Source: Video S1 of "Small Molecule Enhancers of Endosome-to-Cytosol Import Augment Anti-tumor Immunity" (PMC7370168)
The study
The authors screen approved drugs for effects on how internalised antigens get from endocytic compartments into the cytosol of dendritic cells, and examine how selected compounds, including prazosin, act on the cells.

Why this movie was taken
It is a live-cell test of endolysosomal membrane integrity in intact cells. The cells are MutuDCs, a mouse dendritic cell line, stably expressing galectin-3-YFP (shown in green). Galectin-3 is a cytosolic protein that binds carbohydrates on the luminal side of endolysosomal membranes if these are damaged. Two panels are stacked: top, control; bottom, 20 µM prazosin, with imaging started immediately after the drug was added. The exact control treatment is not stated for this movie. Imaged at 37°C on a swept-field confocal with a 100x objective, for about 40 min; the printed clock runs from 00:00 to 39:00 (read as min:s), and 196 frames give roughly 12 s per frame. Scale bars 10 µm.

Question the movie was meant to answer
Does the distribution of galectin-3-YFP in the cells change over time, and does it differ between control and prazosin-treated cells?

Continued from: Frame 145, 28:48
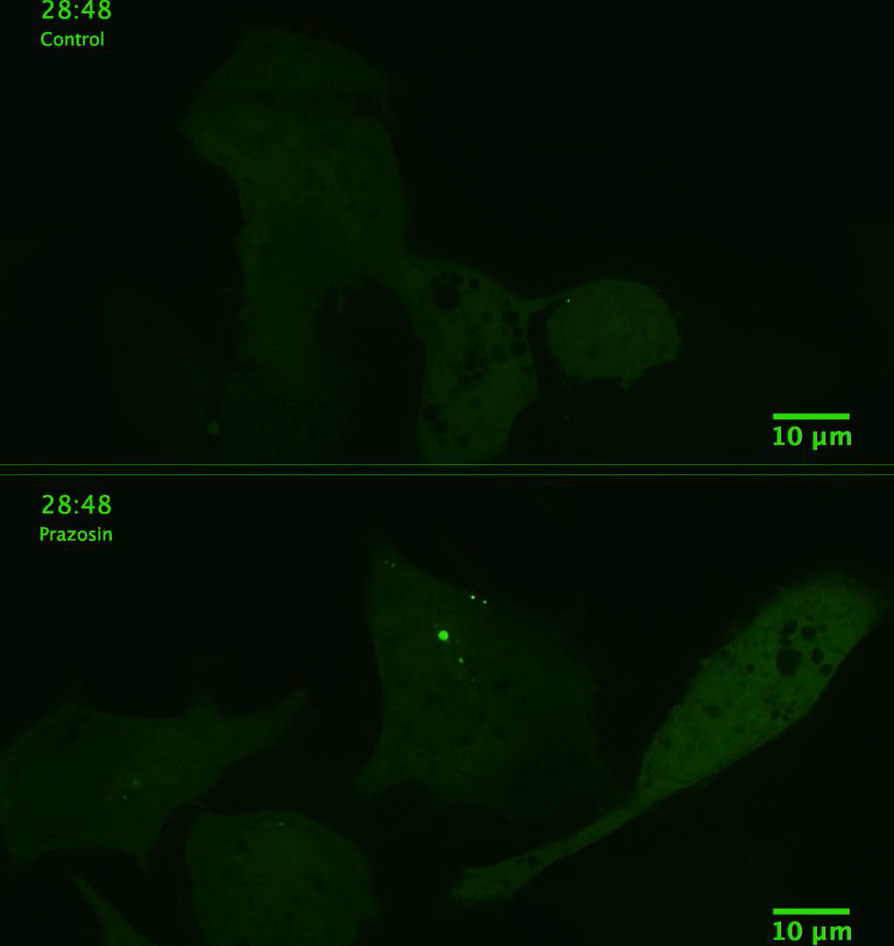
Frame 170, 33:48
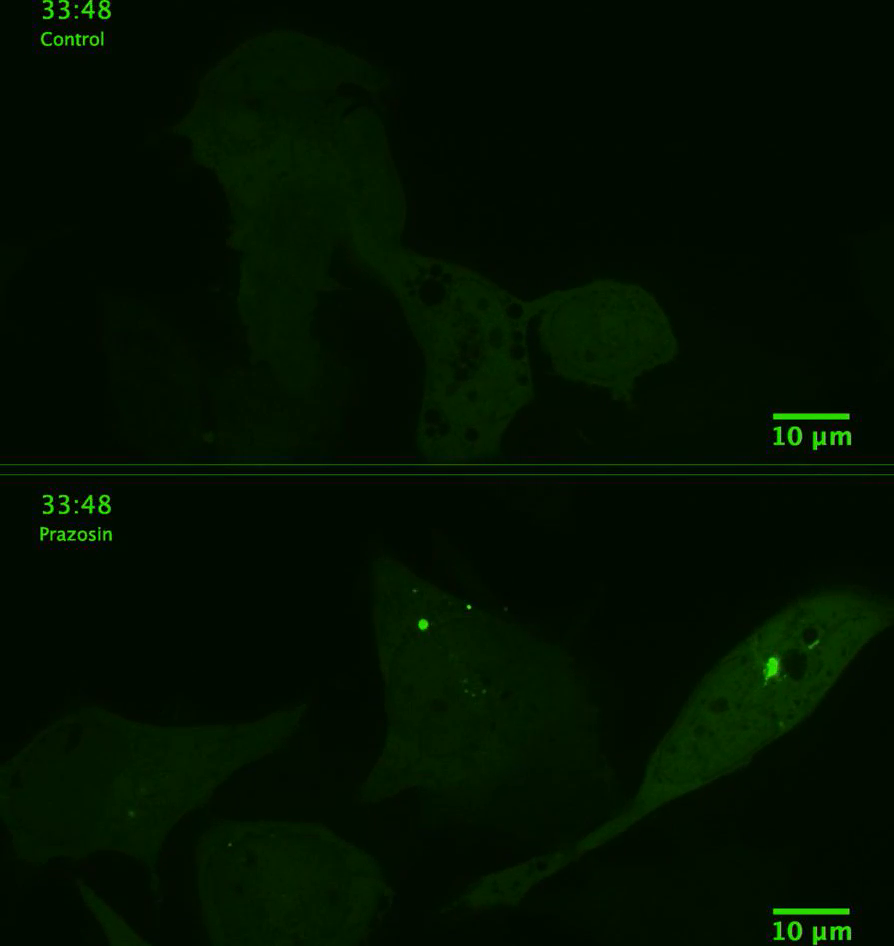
Endolysosomal rupture has probably now reached the brightest prazosin-treated cell, making it the fourth to respond, and it coincides with the loss of small vacuoles. Two adjoining dark vacuoles, roughly 1 to 1.5 µm wide, sit against the large one at 28:48. They shrink at 29:00, are barely visible at 29:12 when a galectin-3-YFP speck appears about 2 µm away, and are replaced by a bright streak at 29:24. Neighbouring vacuoles keep their size over these seconds, so a change of plane is less likely than collapse or entry of cytosol. This repeats the central cell's onset. The streak branches to about 6 µm by 30:24, keeps changing shape, then condenses by 33:48 into a body about 3 µm long, with a shorter streak between two vacuoles. The leftmost cell did much the same, favouring damaged tubules or clustered vesicles over a static aggregate. The large vacuole remains dark and unrimmed.

In the central cell, the round body persists but after 33:12 moves about 3.5 µm toward the upper margin in some 36 seconds, while the cell hardly shifts, suggesting transport. The leftmost cell forms another cluster at 30:24 that largely fades by 32:12, consistent with repeated damage or focus change.

Control vacuoles still exclude the reporter, and the edge speck is gone after 29:36.

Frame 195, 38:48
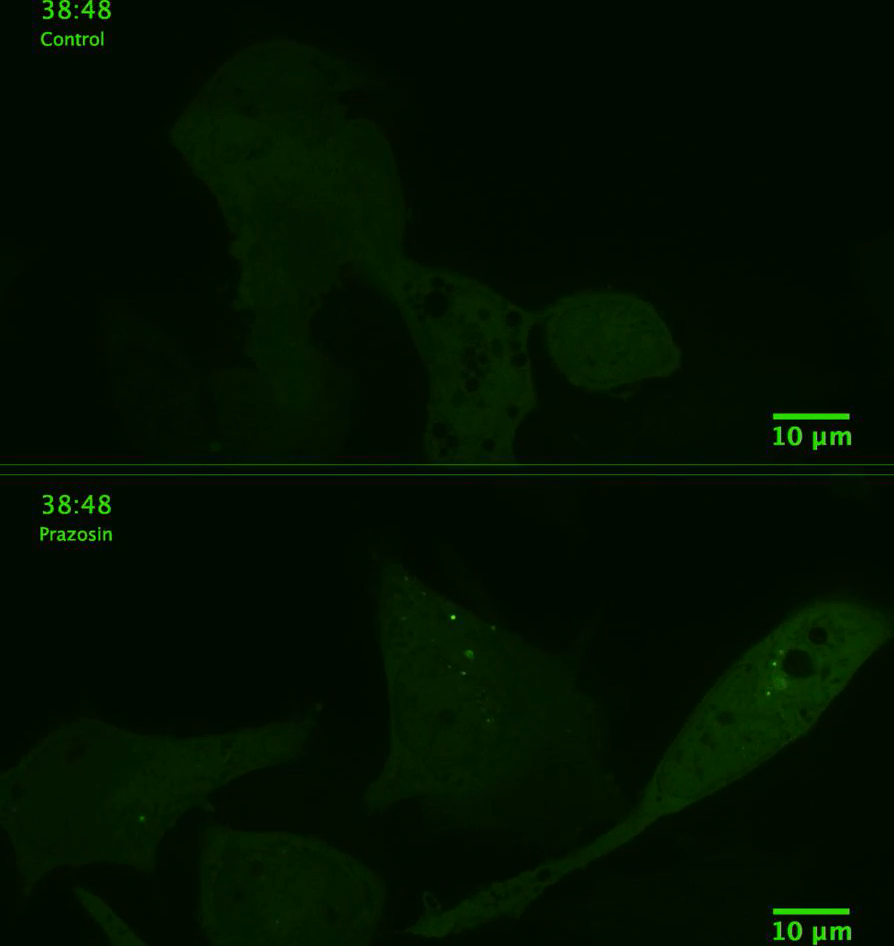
Damaged endolysosomes in the brightest prazosin-treated cell break into smaller units, repeating what the leftmost cell did. The galectin-3-YFP body is still compact at 34:36, lobed at 35:24 and reduced to a few puncta by 37:12. One brightens again around 37:48, then a dim, hazy body remains with small puncta beside the large, still unrimmed vacuole. This fits a damaged tubule dividing or clustered vesicles separating, and the rebound suggests that earlier fading partly reflected movement out of the section rather than repair.

In the central cell, the round body runs on for another 4 µm toward the margin by 34:24, then vanishes within 12 seconds. A smaller round signal is present from 34:48 to 35:36, another at 36:48, and from 37:36 a bright one stays in view and moves about 5 µm inward. Such abrupt losses and returns are too fast for repair and probably show one or more damaged compartments moving up and down through the section. The leftmost cell keeps one punctum.

Treated cells remain motile: the brightest extends its tail several micrometres. Control cells keep galectin-3-YFP diffuse while ruffling. Over the movie, prazosin was therefore associated with local, asynchronous recruitment in all four main cells, briefest in the lower one, consistent with damage to a subset of endolysosomes.

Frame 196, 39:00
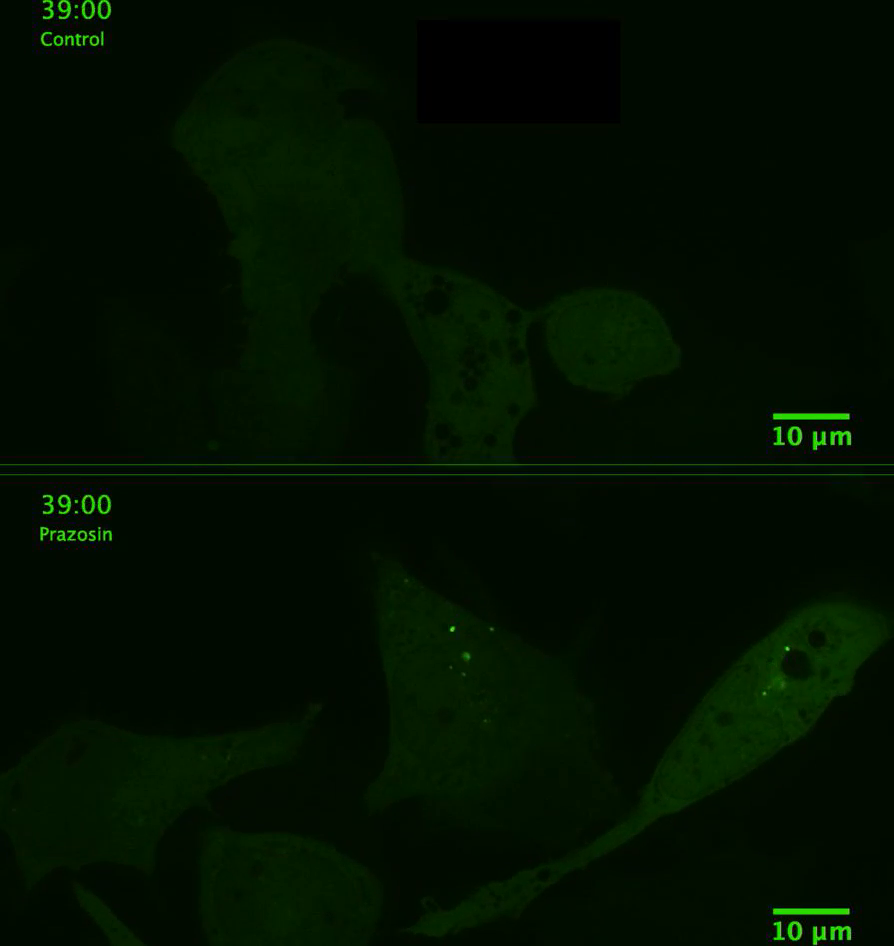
Damaged endolysosomes remain mobile in the prazosin-treated cells over these last 12 seconds, with no clear new rupture. In the central cell, one bright galectin-3-YFP punctum moves about 1.5 µm toward the round body, while that body and a punctum near the margin barely shift. Such independent movement suggests transport or local cytoplasmic flow rather than whole-cell drift. In the brightest cell, the hazy round body is essentially unchanged while its puncta rearrange, with one bright punctum now beside the large, still unrimmed vacuole. The leftmost cell's punctum disappears; so fast a loss is more likely movement out of the section than repair.

Control cells keep the reporter diffuse and their vacuoles unrimmed, while their margins ruffle slightly. The black rectangle lies over cell-free background and is an image artefact, not lost reporter. The movie therefore ends with punctate recruitment still confined essentially to prazosin-treated cells, supporting damage to selected endolysosomes, though it cannot show whether antigen escaped through them.

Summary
Dendritic cells keep internalised antigen behind endolysosomal membranes whose lumenal glycans cytosolic galectin-3-YFP cannot normally reach. A sufficiently large breach lets the reporter bind and concentrate. At 00:00 and 04:24 it is essentially diffuse in both groups, and vacuoles exclude it, so there is no sign of widespread rupture. With prazosin, recruitment then starts cell by cell: the leftmost cell at 06:00, the lower cell at 10:48, the central cell at 19:36 and the brightest cell at 29:12. In the last two, small dark vacuoles disappear beside the first signal within about half a minute, as collapse or filling with cytosol would do. Streaks or compact bodies later give way to separate puncta, as in the leftmost cell by 19:24 and the brightest by 37:12, probably through division of damaged tubules or dispersal of clustered vesicles. Some signals fade, through repair, clearance or loss of focus. Control cells keep the reporter diffuse apart from a recurring sub-micrometre speck, mainly in one rounded cell. Both groups keep remodelling their edges, so the treated cells remain active while selected compartments appear damaged.

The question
Yes: galectin-3-YFP redistributes in the prazosin-treated cells but hardly at all in controls. All four main treated cells form local streaks or puncta, only briefly at strength in the lower one, while most reporter stays cytosolic. Frames 00:00 and 04:24 show the diffuse starting state. Frames 19:24, 28:48 and 39:00 show puncta with prazosin, against one tiny control speck at 28:48. Control specks never grow, whereas treated cells form bodies 1 to 6 µm long. The movie answers clearly for these cells, but only partly as a general drug effect: it shows one field per condition, few cells, apparently one optical plane and an unspecified control. It does not show whether antigen escaped, and reporter aggregation is not formally excluded.

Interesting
1. Small vacuoles vanish as recruitment starts, while the largest is spared. In the central cell (19:24 to 20:00) and the brightest cell (28:48 to 29:24), a pair of vacuoles about 1 to 1.5 µm wide is lost beside the first signal, while a vacuole over 3 µm stays dark and unrimmed throughout. The small ones may have ruptured; the large one may be less acidic or lack suitable glycans. Weakly basic drugs are known to accumulate in lysosomal membranes, and many permeabilise them (PMC7290590). I am confident of the timing, less of the cause, because vacuoles also come and go elsewhere without recruitment. Test: load vacuoles with dextran, add LAMP1 and pH markers, and use LLOMe as a positive control.

2. Onset is abrupt and asynchronous. Responses begin up to 23 minutes apart, suggesting a cell-specific threshold, perhaps set by drug accumulation or lysosome content. Confidence is moderate, because signal could enter from other planes. Test: image many cells in 3D with lysosomal pH, with and without bafilomycin.

3. Damaged compartments change shape and have different fates. Streaks become puncta, while the central cell's round body stays bright for about 11 minutes. This could mean tubule fission, vesicle dispersal, or differing repair and lysophagy. Galectin-3 can also condense on glycoproteins of damaged lysosomes (PMC13542199), which might round up a body. I am confident of the shape change but not the mechanism. Test: fast 3D imaging with LAMP1, ESCRT and LC3 markers, photobleaching of round bodies, plus nocodazole to test microtubule dependence.

